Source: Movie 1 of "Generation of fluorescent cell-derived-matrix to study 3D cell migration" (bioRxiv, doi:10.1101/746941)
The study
The authors describe a protocol for making a thin 3D matrix secreted by cultured cells (cell-derived matrix, CDM), to be used later for filming other cells moving inside it. In the protocol, NIH3T3 mouse fibroblasts are seeded densely on a gelatin-coated glass coverslip and cultured for 8-9 days with ascorbic acid while they secrete matrix. The producing cells then have to be removed.

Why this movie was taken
It documents the cell-removal step. The culture is treated with prewarmed lysis medium (20 mM NH4OH and 0.5% Triton, a detergent, in PBS). The view is a single greyscale transmitted-light panel with no fluorescent marker; the exact optical mode is not stated. It is also not stated whether the cells are ordinary NIH3T3 or the fluorescent-fibronectin line, or whether 00:00 is exactly when the medium was added. The printed clock is in mm:ss and runs from 00:00 to 20:15 over 82 frames, about 15 s apart if evenly spaced. Scale bar 50 µm.

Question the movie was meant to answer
What happens to the cells and to the material around them during treatment with the lysis medium, and over what time?

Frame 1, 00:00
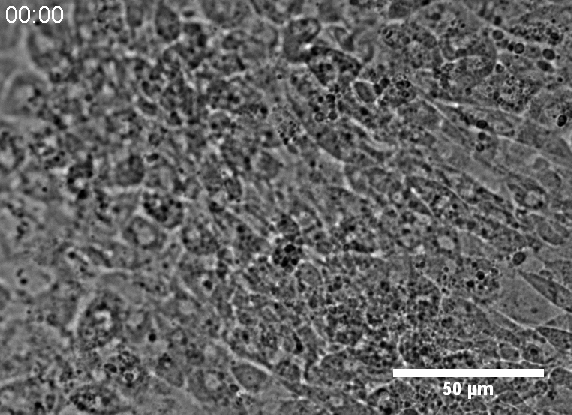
These are NIH3T3 fibroblasts packed into a crowded, probably multilayered sheet after 8-9 days of building matrix, and they still look structurally intact. Cell borders remain sharp, spindle-shaped cells lie side by side in a shared direction through part of the sheet, and several cells show an oval nucleus. Many are loaded with dark, round granules around the nucleus, probably lipid droplets, lysosomes or vacuoles, as is common in long-confluent fibroblasts; without a marker their identity is a guess.

Fibroblasts like these secrete fibronectin and collagen. From other work, integrins pulled by the actin cytoskeleton stretch fibronectin into insoluble fibrils, and ascorbate supports the prolyl hydroxylation that stabilises the collagen triple helix. That matrix should lie beneath and between the cells, but I cannot separate it from cell edges here, since intact cells supply most of the contrast.

The treatment exploits a difference in what holds each part together. Triton should dissolve the lipid membranes and alkaline NH4OH should help loosen and extract cell proteins and nuclei, while the fibrillar network should resist. The intact outlines mean that lysis has not visibly begun, whether or not the medium is already on. The test is whether borders, granules and nuclei disappear together or in sequence, and whether fibres remain.

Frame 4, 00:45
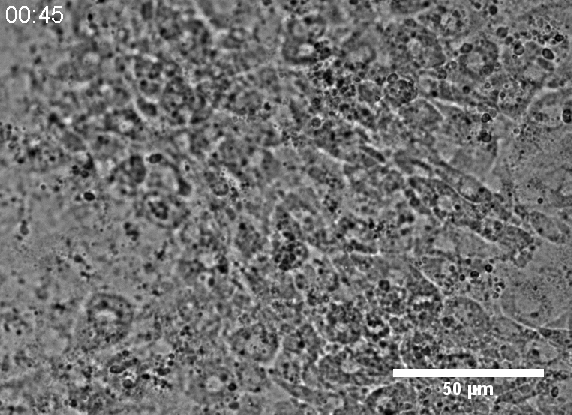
Lysis is under way, and it takes the cells' outer boundaries first. On the left flank of the sheet, bright borders that were sharp at 00:00 fade over the first 30 s and are mostly gone by 00:45. Spindle cells on the right flank also lose their outlines, leaving a flat, finely speckled area. Triton is probably breaking the plasma membranes into mixed micelles, so soluble cytoplasm escapes and the cell interior comes to match the medium optically.

Dark granules outlast the borders, remaining scattered across the cleared areas. Their sharpness there argues against simple defocus. Some rounded perinuclear regions also persist, including a large granular one at lower left, so the cells come apart in sequence.

The crowded centre keeps many aligned borders, perhaps because overlapping cells slow detergent access or hide losses in one layer. No fibrous matrix is distinguishable yet. Such rapid onset suggests the medium was already on, or arrived almost immediately after 00:00.

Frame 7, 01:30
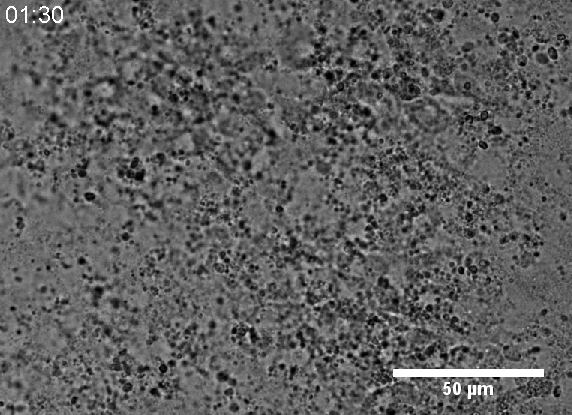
The crowded centre has now lost its cell boundaries too, about 30-45 s after the flanks. The aligned spindle cells still have edges at 01:00, but most are gone by 01:15, and by 01:30 only a few short border segments remain on the right. This short lag fits slower detergent access through overlapping cells rather than real resistance.

The cell interiors come apart almost as quickly. The large perinuclear body at lower left is gone by 01:00, and most nuclear outlines fade by 01:30, though a faint oval persists at upper right. Loss of outline does not prove that the chromatin has gone.

Compact granule clusters loosen into scattered particles, probably because the membranes and cytoskeleton that held them are failing. The granules' survival makes lipid droplets likelier than membrane-bound vacuoles, since a neutral-lipid core is harder to solubilise. They stay roughly where the cells lay, perhaps held by cell remnants or matrix, but no fibres can be resolved yet.

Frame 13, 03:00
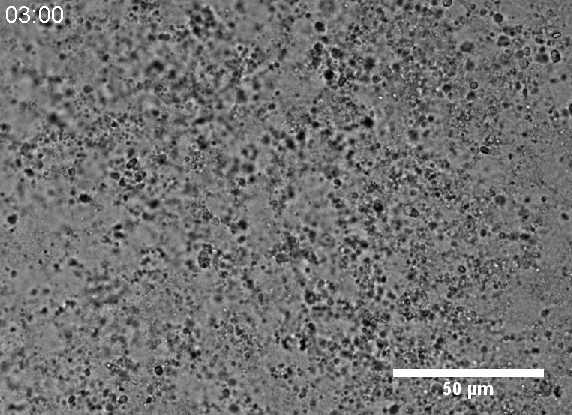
The fast phase of lysis ends here. The last border segments and the faint nuclear oval on the right are lost by about 02:00, leaving no recognisable whole cell. Membrane and soluble cytoplasm have probably gone into solution; leftover DNA or cytoskeleton could still be present but too low in contrast to see.

What follows is slower. The granules gradually thin out, most clearly toward the upper right, where dense dark clusters give way to fine specks. Triton may be slowly solubilising the droplets, though some could simply have drifted away or out of focus. What remains also spreads slightly: granules on the left flank shift about 1 µm outward while the centre stays put, perhaps because the pull of the cells' cytoskeleton has gone.

Many remaining granules move only about half a micron from 02:15 to 03:00. Free micron-sized particles in water should wander several micrometres in that time, so something is probably holding them: a detergent-resistant cell remnant, the secreted matrix, or both. That is indirect evidence for a network, since no fibres are distinguishable yet.

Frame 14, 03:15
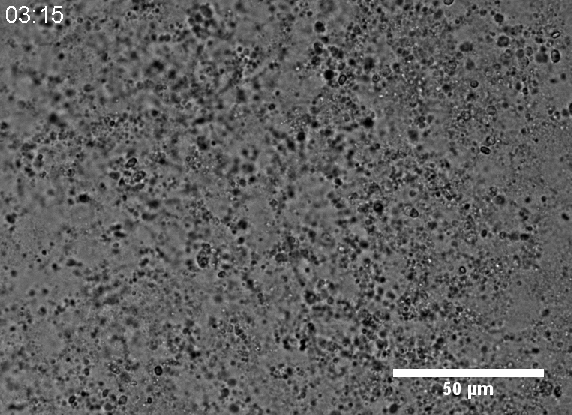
The lysed sheet barely changes over these 15 s, which fits the slow phase that followed the loss of the cells. The larger granules keep both their positions and their arrangement: the short row at right, the ring-shaped granule and the paired body near it all stay within about a micron, while some smaller ones in loose clusters shift slightly against each other. That pattern suits particles tethered in, or trapped by, a soft residue better than particles free in the medium, though it cannot tell secreted matrix from detergent-resistant cell remnant.

Granule loss is not measurable over this step; the whole field is dimmer, so their lower brightness should not be read as dissolving. Triton is probably still acting on the droplets, but slowly. A faint oblique streak among the granules at upper centre could be a first matrix fibre, but it needs to persist before I would call it one.

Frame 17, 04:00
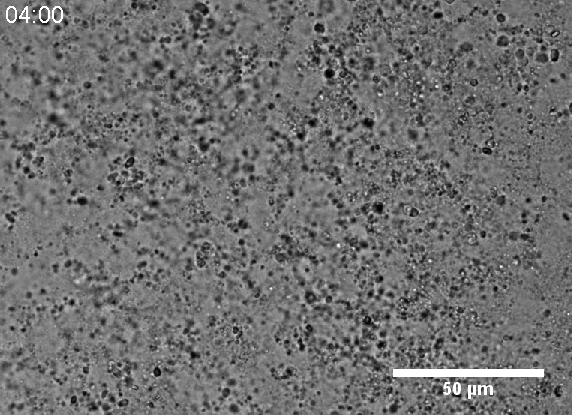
The residue of the lysed cells stays in place while individual granules change character, so the slow phase is now acting on the particles more than on their arrangement. The large dark granules and most clusters keep their positions over 45 s, which strengthens the case that something soft anchors them.

Some granules turn paler or gain a bright rim. A pale round body appears beside the paired granule at right by 03:30 and persists, another forms below it toward the row of dark granules, and grey, rounded bodies become clearer in the upper-right group. Triton may be entering droplets and altering their contents, or neighbouring droplets may be merging. A small change in height could also flip a droplet from dark to bright, although many neighbours remain dark.

Wholesale granule loss is still not evident. The faint oblique streak is no clearer, so I would not yet call it a matrix fibre.

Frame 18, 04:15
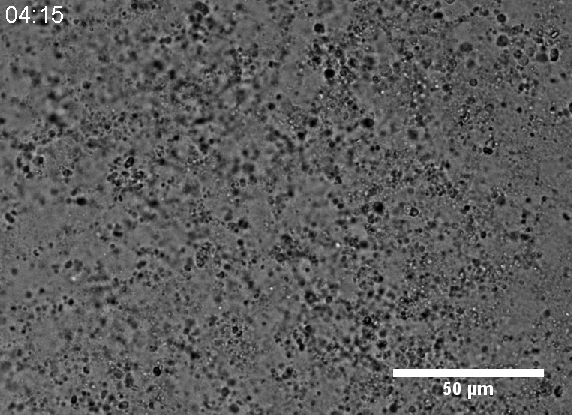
The residue of the lysed fibroblasts is essentially unchanged over these 15 s, which fits the slow phase. The large granules, the paired body with its pale neighbour and the dark row to its right all keep their positions, while smaller granules within loose clusters shift slightly against each other. Whatever anchors the particles is still holding, with some local give, as expected of a soft meshwork or cell remnant.

The pale body near the dark row is now only a faint outline, and a small ringed granule has become distinct farther down on the right. Triton could be extracting one droplet's contents, but slight movement in height would give the same mix of losses and gains. That weakens my 04:00 suggestion that such contrast changes reflect altered droplet contents. The whole field is also dimmer, so darker granules are no sign of a change in composition. Neither net granule loss nor a convincing matrix fibre is visible.

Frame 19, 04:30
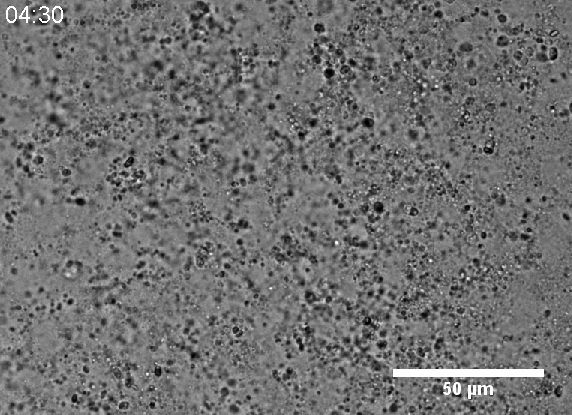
The residue left by the fibroblasts still holds its shape, with no clear progress in clearance over these 15 s. The large dark granules, the paired body with its pale neighbour and the dark row to its right stay in place, while small granules in the loose clusters between them rearrange slightly. Thermal motion probably jostles the small particles within whatever soft residue, matrix or cell remnant, retains the larger ones.

The pale body near the dark row, which I thought might be losing its contents at 04:15, is clearer again beside a grey round granule. Extraction by Triton should not reverse, so a small change in height is the better explanation, and single-frame changes in granule contrast are poor evidence of dissolution. The field is also brighter overall, so paler granules do not indicate loss of material. The droplets, if that is what they are, resist detergent far longer than the plasma membranes did. Matrix fibres remain unresolved.

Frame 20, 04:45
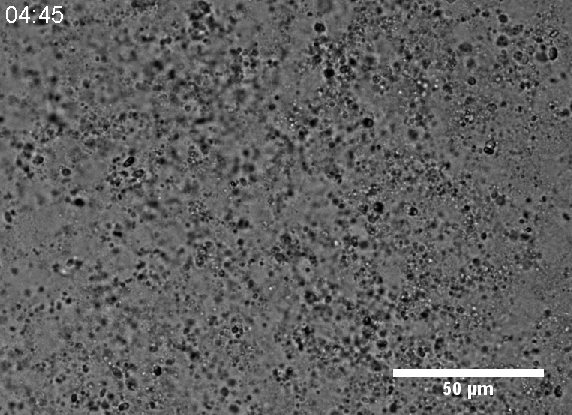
The residue of the lysed fibroblasts still holds together, and clearance makes no measurable progress over these 15 s. The largest granules, including the paired body at right and the dark row beside it, stay within about half a micron. Free particles 2-3 µm across in water should diffuse roughly 3 µm in that time, so they are clearly restrained. Most small granules in the loose clusters, roughly four in five, can also be found again within 0.7 µm of where they were. They jostle inside a soft residue but do not change places freely.

Sticking to the gelatin-coated glass could also hold granules still. However, blurred granules on the left keep their places near sharp ones, suggesting that particles are held at several heights. That favours a residue with some thickness, either secreted matrix or detergent-resistant cell remnant.

The granule rosette at left looks looser, but one frame cannot separate dispersal from a change in height. The field is dimmer again, and no fibres are resolved.

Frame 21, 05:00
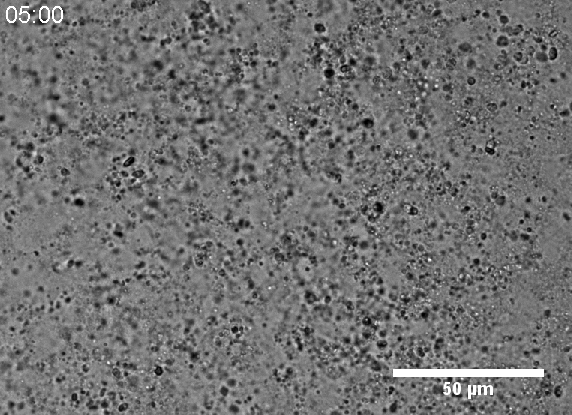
The residue of the lysed fibroblasts is still stable, with no measurable clearance over these 15 s. The largest granules, including the paired body at right and the dark row beside it, hold their places. The small granules between them also stay close to where they were, about four in five within 0.7 µm, so their loose clusters keep their outlines and the granule-poor gaps stay open. Submicron particles free in water should spread about 5 µm in this time and start to fill those gaps, so even the small granules are probably confined locally, in matrix or cell remnant, rather than free.

The granule rosette at left is intact, so its looser look at 04:45 was probably a change in height or slight jostling, not the start of dispersal. The field is brighter again, so paler granules do not show that Triton has dissolved them. Matrix fibres are still not resolved, and their survival remains an inference from this confinement.

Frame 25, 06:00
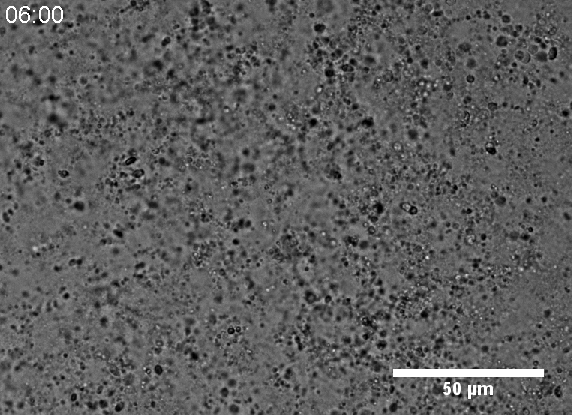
The residue still holds most of its granules over this minute, but one small bright body or cluster near the left edge of the lysed sheet is on the move. It travels about 10 µm up and to the left in similar steps of 2-4 µm every 15 s, while the dark pair it passes and the oblique row of granules below barely shift. It had been moving the same way since at least 03:30, so it is crossing this region rather than breaking away here. Such a directed path suggests that slow flow carries it, perhaps above the residue. It makes a useful comparison: loose debris does travel this far, so its neighbours are restrained.

The largest granules, including the paired body at right, also stay put. In the rosette, the two large granules remain while smaller ones shift around them, which suggests local give rather than wholesale release. The oblique row may follow a fibre or an old cell edge, but no fibre is resolved. The field is dimmer again; distinct granules are only a few percent fewer than a minute ago, so release and dissolution both remain slow.

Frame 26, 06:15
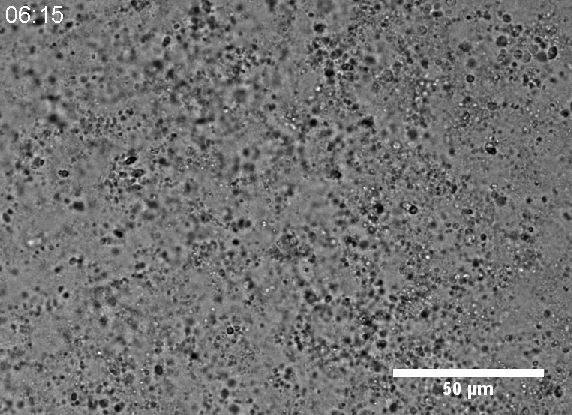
The residue of the lysed fibroblasts still holds its granules, with no measurable clearance over these 15 s. The largest ones stay within about a micron, including the dark member of the paired body at right and the two main granules of the rosette, while small granules in the loose clusters jostle by a few tenths of a micron. The granule-poor gaps stay open, so the confinement inferred earlier persists.

The pale member of the pair has faded beside its unchanged partner. Triton could be extracting it, but a similar pale body returned at 04:30, so a slight tilt or change in height is as likely until the loss persists.

The small bright body at the left edge moves almost 3 µm farther up and to the left, the same direction and pace as over the last minute. That supports slow flow past the anchored granules better than random diffusion or a loose tether. The field is brighter again, so paler granules do not indicate dissolution, and matrix fibres remain unresolved.

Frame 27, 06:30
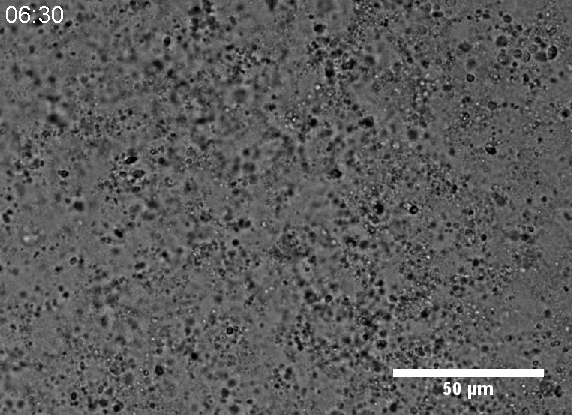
The residue of the lysed fibroblasts still holds its granules, with no measurable clearance over these 15 s. The largest dark granules, including the ring-shaped one with a pale neighbour right of centre and the two main granules of the rosette, stay within about half a micron. Small granules in the loose clusters again jostle slightly, and the granule-poor gaps stay open. This repeated local jostling without spread fits particles confined in a soft residue, though it still cannot separate secreted matrix from cell remnant.

The small bright body at the left edge moves about 2 µm farther up and to the left. Another step in the same direction fits steady carriage by slow flow; hindered diffusion should have turned it back by now.

A few bright specks in the right-hand clusters fade while others persist, probably from small changes in height rather than extraction by Triton. The field is dimmer again, and matrix fibres remain unresolved.

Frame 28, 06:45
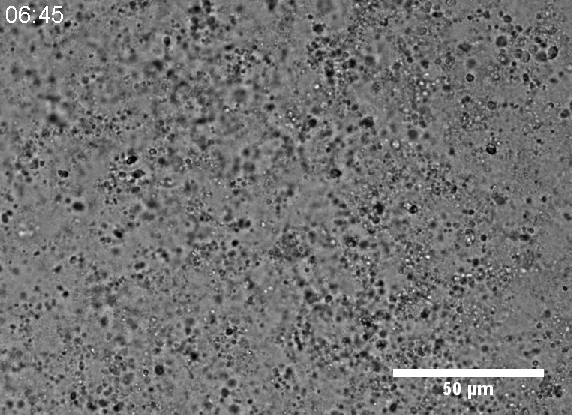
The residue of the lysed fibroblasts still retains its granules, with no measurable clearance over these 15 s. The ring-shaped granule with its pale neighbour, the dark granule to its left and the two main granules of the rosette stay within about a micron. Small granules jostle inside their clusters without filling the gaps, so the local confinement persists, whether by matrix or cell remnant.

Many small granules in the right-hand clusters now look bright, including a short row at their right side and one inside a ringed granule above it. Because several change together while their dark neighbours stay put, a slight shift in height is likelier than droplets swelling or losing contents to Triton. It also supports reading the fading at 06:30 as optical.

The small bright body at the left edge moves another 2 µm or so, up and to the left as before. Its constant direction and pace keep favouring slow flow over a tether. Matrix fibres remain unresolved.

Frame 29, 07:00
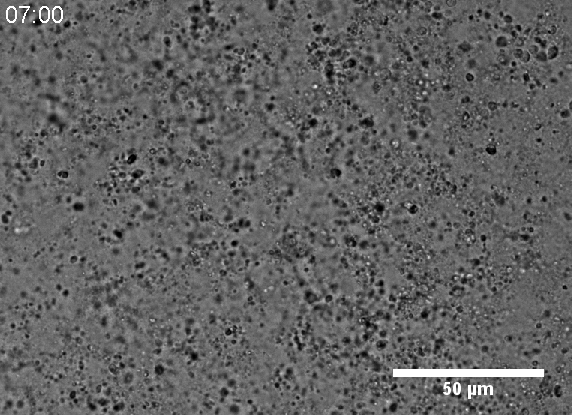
The residue of the lysed fibroblasts still holds its granules, and clearance makes no measurable progress over these 15 s. The ring-shaped granule with its pale neighbour, the dark granule to its left and the two main granules of the rosette stay within about a micron. Small granules again shift locally: several dark ones just below the bright row at right now sit in a looser ring, while nearby gaps stay open. Their confinement therefore continues, in secreted matrix or cell remnant.

Part of that bright row and the bright interior of the ringed granule above it persist, while other bright specks fade, so the mixture still points to small height changes rather than extraction by Triton.

The small bright body at the left edge moves about 2 µm farther up and left. It has now kept this course for more than three minutes among granules that stay put, so it is drifting freely while they are held. The field is dimmer, and matrix fibres remain unresolved.

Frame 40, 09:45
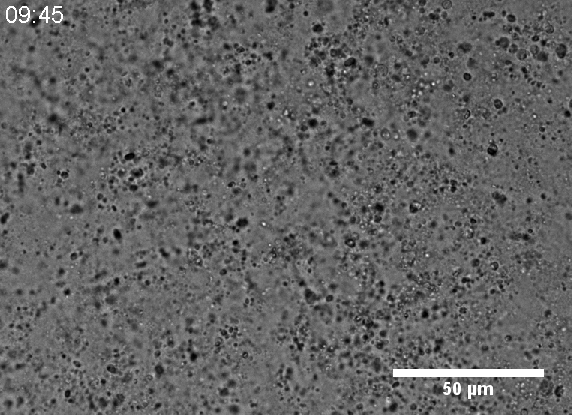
The lysed fibroblasts' residue mostly holds over nearly three minutes while granules are lost very slowly. After allowing for a slight fading of all of them, distinct small granules are about a tenth fewer than at 03:15 and the larger ones nearly unchanged. Triton may be dissolving the smallest, or they may be drifting off. The ring-shaped granule with its pale neighbour, the two main rosette granules and the large upper-right bodies stay near their places. Two touching granules near the centre close up into one compact body, another compact one gives way to a looser group, and a ringed body is newly distinct at upper right from about 08:30. Coalescence, detachment, rotation or changes in height could explain these.

The bright body keeps its course and leaves at the left edge by about 08:30, having covered some 35 µm since 03:30.

At lower left, short oblique streaks lie among the granules, roughly parallel to the granule row below. They have kept the same place since about 03:00, when the cells had just gone. They could be aligned matrix strands, but cell-edge or cytoskeletal remnants or blurred granules would look similar; no network is resolved.

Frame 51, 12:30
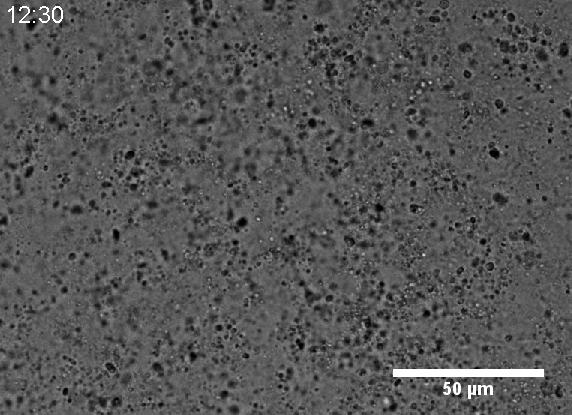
The lysed fibroblasts' residue stays largely in place for another 2 min 45 s, long after the cells themselves dissolved. The ring-shaped granule with its pale neighbour, the two main rosette granules and the large upper-right bodies remain within about 2 µm, whereas free particles that size in water would wander roughly 10 µm. Granules also move less than they did just after lysis, a median of about 0.3 µm a minute against 0.7 µm, so the anchoring is not visibly failing under Triton and the residue has probably settled.

Change is confined to individual granules. At right, a ringed body looks darker and more solid from about 11:00, and a distinct dark granule stands out at the end of a smeared cluster. Neighbouring droplets could be merging as detergent strips their protein coats, but rotation or settling into focus is equally possible. Small granules still jostle, with little further net loss in a dimmer field.

The oblique streaks at lower left vary in sharpness but hold their place. That fits something fixed in the residue, not necessarily fibres. The surviving matrix remains inferred from confinement, and cell remnants are not excluded.

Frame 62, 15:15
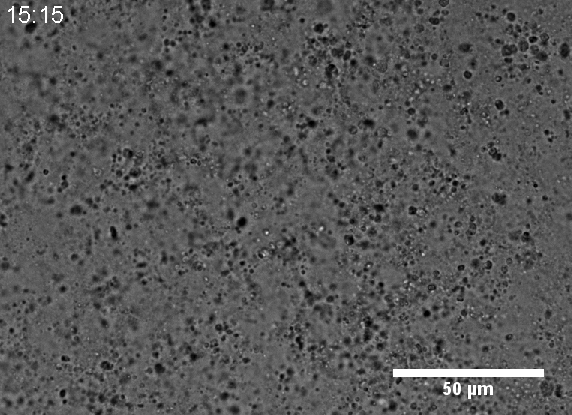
The lysed fibroblasts' residue still holds most of its larger granules, while one compact body comes apart. At right, a dense dark body stays compact to about 14:00, then resolves by 15:15 into two or three rounded bodies in the same place, one of them ringed. A ringed body already lay beside the dark one early in the slow phase, so overlapping neighbours have probably swung apart. Triton stripping the proteins or membrane remnants that glued them together could contribute. True merged droplets should not separate again, so this weakens the droplet merging I suggested at 12:30, at least as a general explanation.

The anchoring persists. The elongated dark granule at left tilts slightly but moves only about a micron, as if loosely held rather than free, and the large dark granule near the centre hardly shifts. Small granules jostle, and several bright ones become clearer near the centre, with no clear net clearance. The lower-left streaks stay in place but no clearer, so matrix survival remains an inference from the anchoring.

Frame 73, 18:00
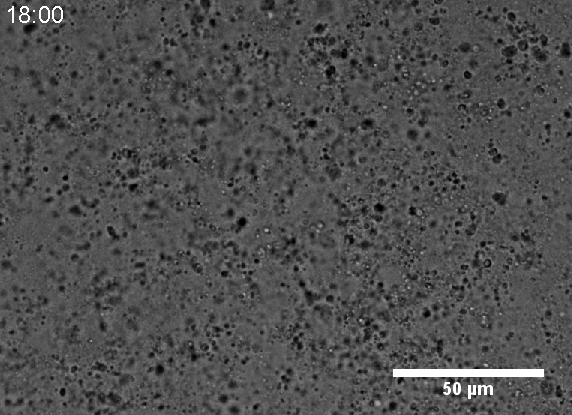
The lysed fibroblasts' residue keeps holding its larger granules, but some turn or shift slightly within their sites. The elongated dark granule at left goes from nearly upright at 15:15 to angled by 16:30 and clearly oblique by 17:30-18:00, while its centre moves about a micron or less. A free body about 4 µm long in water should tumble within a minute, so this slow turn suggests a soft, off-centre attachment or a tight pore. It may really be two stuck granules hinging against each other.

Local regrouping continues: beside a blurred body just above it, granules form a short arc that persists from about 16:30, and at far right a knot resolves into two touching bodies. Partial loss of glue to Triton is possible, as is rotation into view.

The bright granules near the centre have faded, so their appearance at 15:15 was probably a height effect. There is no clear net clearance in a dimmer field, and no fibres are resolved; matrix and cell remnant both remain candidates for the anchor.

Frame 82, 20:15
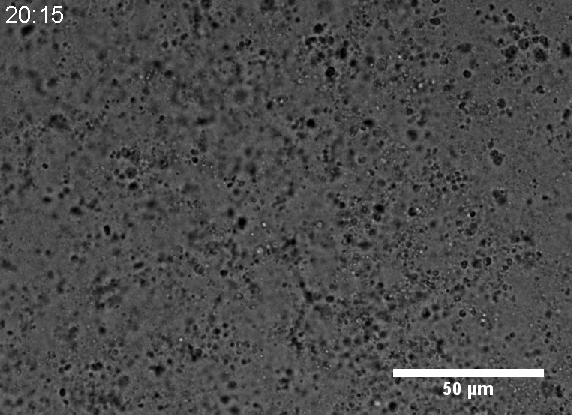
The lysed fibroblasts' residue still anchors most larger granules at the end of the movie, but the elongated granule at left comes apart. It stays oblique, with a smaller piece at its lower end, until about 19:45. By 20:00-20:15 the upper part is a compact, nearly upright body, and the smaller piece is left behind beside another granule, its centre about 4 µm away. It was therefore probably two or more stuck granules, as I guessed at 18:00, and the link between them has given way. Triton loosening the glue would explain that, as would simple thermal pulling. Neither piece wanders off, so each seems to have its own anchor.

At right, a compact dark body resolves into a mottled, paler cluster from about 19:00 and stays that way to 20:15, again by loosening, rotation or a height change. The large granule near the centre and the upper-right group hardly move, and there is no clear wholesale clearance.

Overall, recognisable cells vanish within about 2 min, while most of their granules persist for another 18. The lasting confinement is consistent with surviving matrix, but no fibres are resolved and cell remnants remain possible, so staining or washing would be needed to tell.

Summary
Fibroblasts that have spent days secreting matrix are held together by lipid membranes and soluble proteins, which detergent and alkali should extract, whereas fibrillar fibronectin and collagen should largely resist. At 00:00 the crowded sheet is intact, with sharp borders, oval nuclei and many dark granules. Borders on the flanks fade within 30-45 s; those in the aligned, crowded centre follow by 01:15-01:30, and nuclear outlines go over a similar period. By about 02:00 no recognisable cell remains, probably because Triton has dissolved the plasma membranes and let the cytoplasm escape.

A slow phase follows. Distinct small granules fall by roughly 10-15% between 03:15 and about 11:00, larger ones by less, and then numbers level off while all granules fade somewhat. Most that can be followed stay near their places to 20:15, small ones jostle, and a few composite bodies come apart. The residue also creeps outward, by about 3.5 µm on the left flank and 2 µm on the right. One bright body crosses the left flank at 2-3 µm every 15 s from at least 03:30 and leaves the view by about 08:30, showing that unanchored debris can move. The others are therefore probably held by a soft residue: secreted matrix, detergent-resistant cell remnant, or both.

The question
The movie answers this partly. For the cells the answer is clear: they lose their borders and then all recognisable structure between 00:00 and about 02:00, as the frames at 00:45, 01:30 and 03:00 show. The onset is less certain, because 00:00 may not be the moment of addition, and lost outlines do not prove that DNA and cytoskeleton were removed.

For the surrounding material the answer is indirect. Granules persist from 04:00 to 20:15, many at nearly fixed positions, which is consistent with surviving matrix. However, no fibrous network is resolved; the oblique streaks at lower left stay in place from about 03:00 but cannot be identified. The treatment had not cleared the granules by 20:15. In another movie of this study (Movie 2), similar granules sit in the finished matrix and keep their arrangement for over 4 h while a fibroblast crawls among them. So such granules can outlast preparation, and being held in matrix is a plausible reason for their stillness here.

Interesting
First, most granules outlast the plasma membranes by at least 18 min. They may be neutral-lipid droplets, whose cores resist Triton, or insoluble aggregates; I am moderately confident that they are not ordinary membrane-bound vacuoles. BODIPY and LAMP1 labelling before lysis, followed through treatment, would test this. If they are lipid, they could contaminate the finished matrix.

Second, the granules are confined, and more tightly after the first few minutes: medium-sized ones shift a median of about 0.7 µm a minute just after lysis but 0.3 µm later. They may be reporting the stiffness and pore size of a residue that settles. Confinement itself is fairly certain; its cause is not. Particle tracking in fluorescent-fibronectin matrix, with actin and DNA stains and with DNase or collagenase added, would separate matrix from remnant.

Third, the crowded centre loses its borders 30-45 s after the flanks, and the flanks then shift outward. Overlapping cells may slow or deplete detergent, and loss of cytoskeletal tension may let the residue relax, but uneven medium arrival, flow or swelling could do the same; confidence is low. Varying cell density and flow direction with a membrane dye, and relaxing actomyosin with blebbistatin before lysis, would distinguish these.

